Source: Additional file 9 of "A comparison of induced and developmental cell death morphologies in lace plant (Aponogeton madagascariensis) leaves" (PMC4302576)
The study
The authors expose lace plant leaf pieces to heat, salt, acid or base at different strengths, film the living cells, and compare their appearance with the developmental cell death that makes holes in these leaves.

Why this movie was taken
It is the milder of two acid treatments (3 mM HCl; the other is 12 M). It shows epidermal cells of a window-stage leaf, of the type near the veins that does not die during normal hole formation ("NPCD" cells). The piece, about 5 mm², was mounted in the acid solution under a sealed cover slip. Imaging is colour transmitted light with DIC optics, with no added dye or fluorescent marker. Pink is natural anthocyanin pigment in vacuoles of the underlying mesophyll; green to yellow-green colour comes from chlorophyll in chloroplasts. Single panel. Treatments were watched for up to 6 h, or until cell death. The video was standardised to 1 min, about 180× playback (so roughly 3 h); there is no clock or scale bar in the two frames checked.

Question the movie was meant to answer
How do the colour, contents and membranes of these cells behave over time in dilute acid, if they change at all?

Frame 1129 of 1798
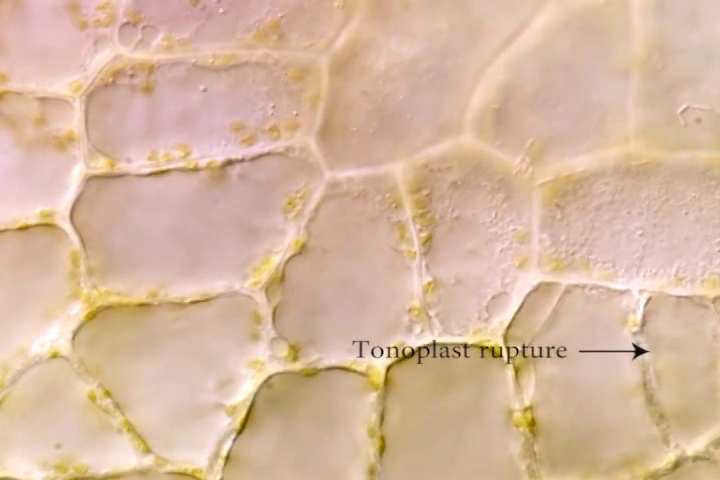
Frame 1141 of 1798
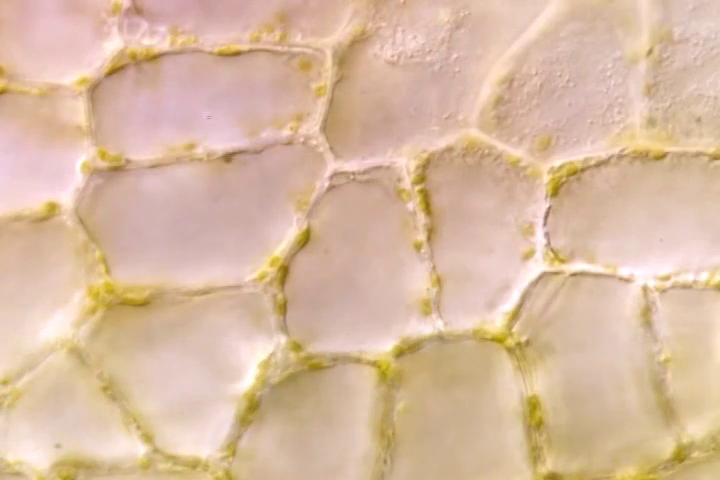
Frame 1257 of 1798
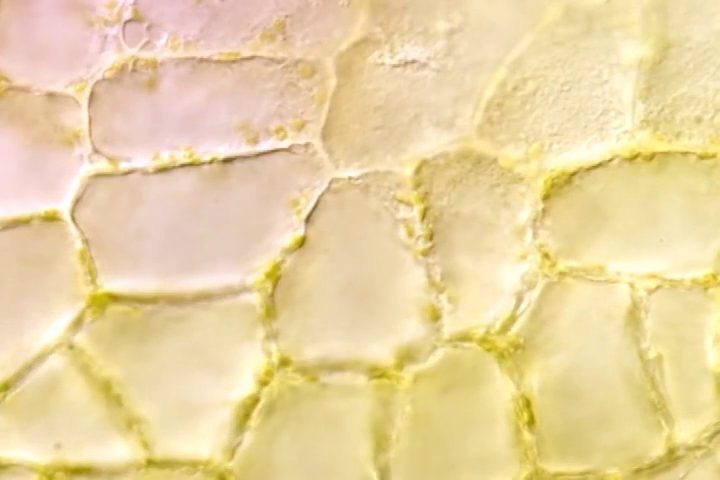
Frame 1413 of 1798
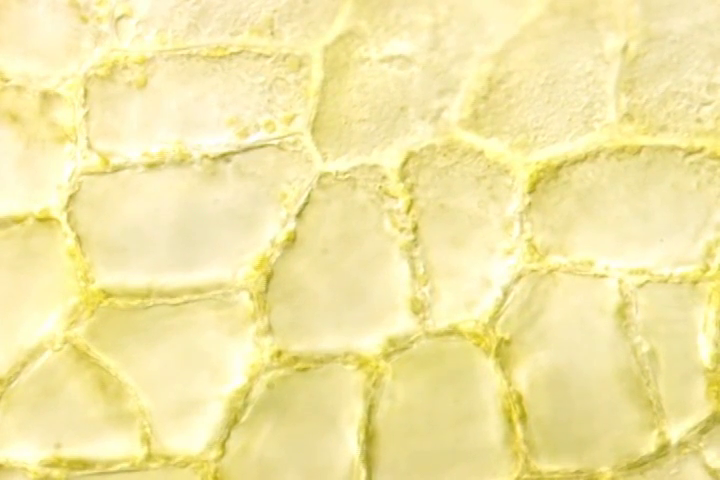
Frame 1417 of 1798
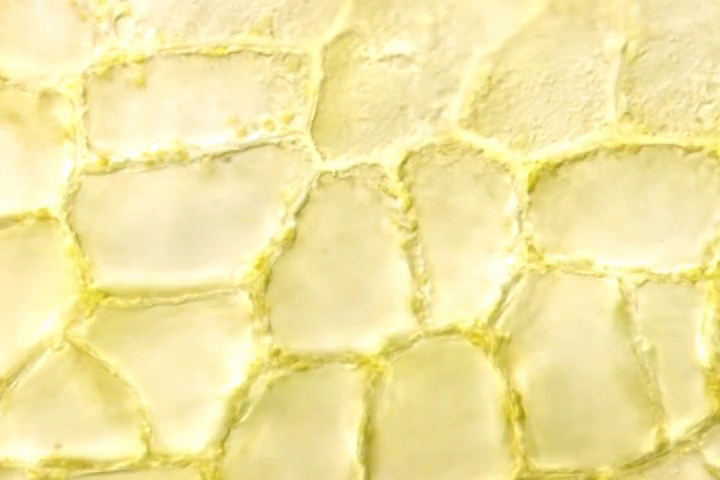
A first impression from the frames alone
Epidermal collapse is abrupt per cell and staggered in the same order as mesophyll fading. Frames: smooth vacuolar margins become ragged or beaded within a couple of minutes per cell, while crossing the field takes far longer; the upper-left cells change last. Inference: each cell reaches a threshold and fails quickly, and its timing is set by local acid dose or by a neighbour's failure. Abrupt individual failure after slow decline resembles a switch rather than gradual dissolution. Focus shifts are a partial confound.

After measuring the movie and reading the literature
Acid-treated leaf cells give way one by one
In one movie of lace plant leaf in weak acid, the shared walls of 8 of 9 testable cells moved inward together, usually within one to two minutes, at times spread over about a quarter of an hour, as if each cell suddenly lost its internal pressure.

Three limits come first. There is no pressure or membrane marker, so turgor loss is inferred. Margin raggedness, the reader's own sign, was judged only by eye. The cut edge is out of view and only one 3 mM HCl movie exists, so acid dose and repeatability within this treatment are untested.

What is seen is wall motion. After drift correction, 10 of 16 tracked walls bow into one cell and later return as the neighbour changes. The wall between right-of-central and the cell below moves down at frame 1204 and back at 1247; the floor of the central cell moves down at 1256 and back at 1314. With polarity fixed by geometry, walls of 8 of 9 testable cells move inward together; the set exceeds a shifted null (p=0.0005), and 22 of 27 cell-wall pairs contribute. The exception is the large right cell the reader named first. Steps last 8-21 frames in 23 of 25 events, about 1-2 minutes nominally, while the 11 timed cells span 158 frames, about 16 minutes. No splice lies in 1150-1410.

Some evidence points the other way. Several walls creep slowly before or between steps, and a wall I had labelled a control moved about 7 px. A gradual decline before the step is therefore possible. My best inference remains that each cell loses turgor abruptly and a still-turgid neighbour pushes the wall in (0.8).

The order resembles colour fading (Spearman 0.84, n=11), and half-fade precedes collapse in 11 of 11 cells, but lags vary from 16 to 98 frames. Once a lower-right to upper-left gradient is removed, no relation is detectable (r=0.14, p=0.68). A shared front suffices; 11 cells cannot rule out more. Seven of 12 touching pairs fail within 30 frames of each other, which leaves room for neighbour influence, yet five take 43-70 frames, and the central cell lasted 57-66 frames beside two failed cells. Contact is not an immediate trigger.

Other movies help only partly. In 30 mM NaOH collapse is staggered by eye and three of eight walls show usable returns, but outward steps coincide with text changes. In 1 M NaOH it is staggered with one-way steps. Heat kymographs show no swings, nor do four readable control kymographs, though the control tracker failed.

The paper reports colour loss, vacuolar swelling and tonoplast collapse; Figure 4C,D shows before and after. Per-cell timing and wall deflection are not in the passages I read. The nearest other paper opened describes rupture in developmental death. This is a modest new case of ordinary turgor mechanics.

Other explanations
Focus drift or splice: 0.05 for the main steps; one cell's walls move inward together while non-adjacent walls are nearly still, and no splice lies in 1150-1410. 
Gradual dissolution: 0.1; opposed by 8-21 frame steps in 23 of 25 events, but supported by slow creep in several walls, and margin texture was not measured. 
Neighbour failure contributes to timing: 0.25. For it: 7 of 12 touching pairs fail within 30 frames of each other. Against an immediate trigger: 5 of 12 take 43-70 frames, and central lasted 57-66 frames beside two failed cells. No permutation test was run. 
Fading beneath causes collapse: not shown. Half-fade precedes collapse in 11 of 11, which fits it, but residual r is 0.14 and n=11 gives little power. 
Local wall softening rather than pressure: 0.1; return steps are hard to explain this way.

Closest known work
Nearest opened: PMC4302576 (source): reports tonoplast collapse in this movie; left as new is the per-cell timing and wall deflection. PMC3466136 (opened, passages): developmental death in lace plant, vacuole swelling, tonoplast rupture, plasma membrane collapse about 20 min later, along a spatial gradient; different trigger, no wall swing in the passages returned. PMC6900583 (opened, a check, but only the abstract came back): cell-ablation review; that neighbours expand into killed cells is my recollection, not verified. Not opened, search summary only: PMC13181395 (drying soybean roots, turgor loss by cell layer), PMC4844282 (plasmolysis review).

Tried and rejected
Global sharpness: dominated by text overlays and the dissolve. Local decorrelation map: patchy, mixes wall motion and texture. Control tracker: up to 15 px in 18 frames, other walls 2.5-4.8 px, overlapping the smaller acid movements (acid 0.8-12 px), so not usable as a negative. Wall S as a control: it moved, rejected. First event-to-cell assignment was made after looking; repeated with fixed polarity and a null. Several NaOH tracks rejected because of text overlays. Collapse-fade link beyond the gradient: none found.

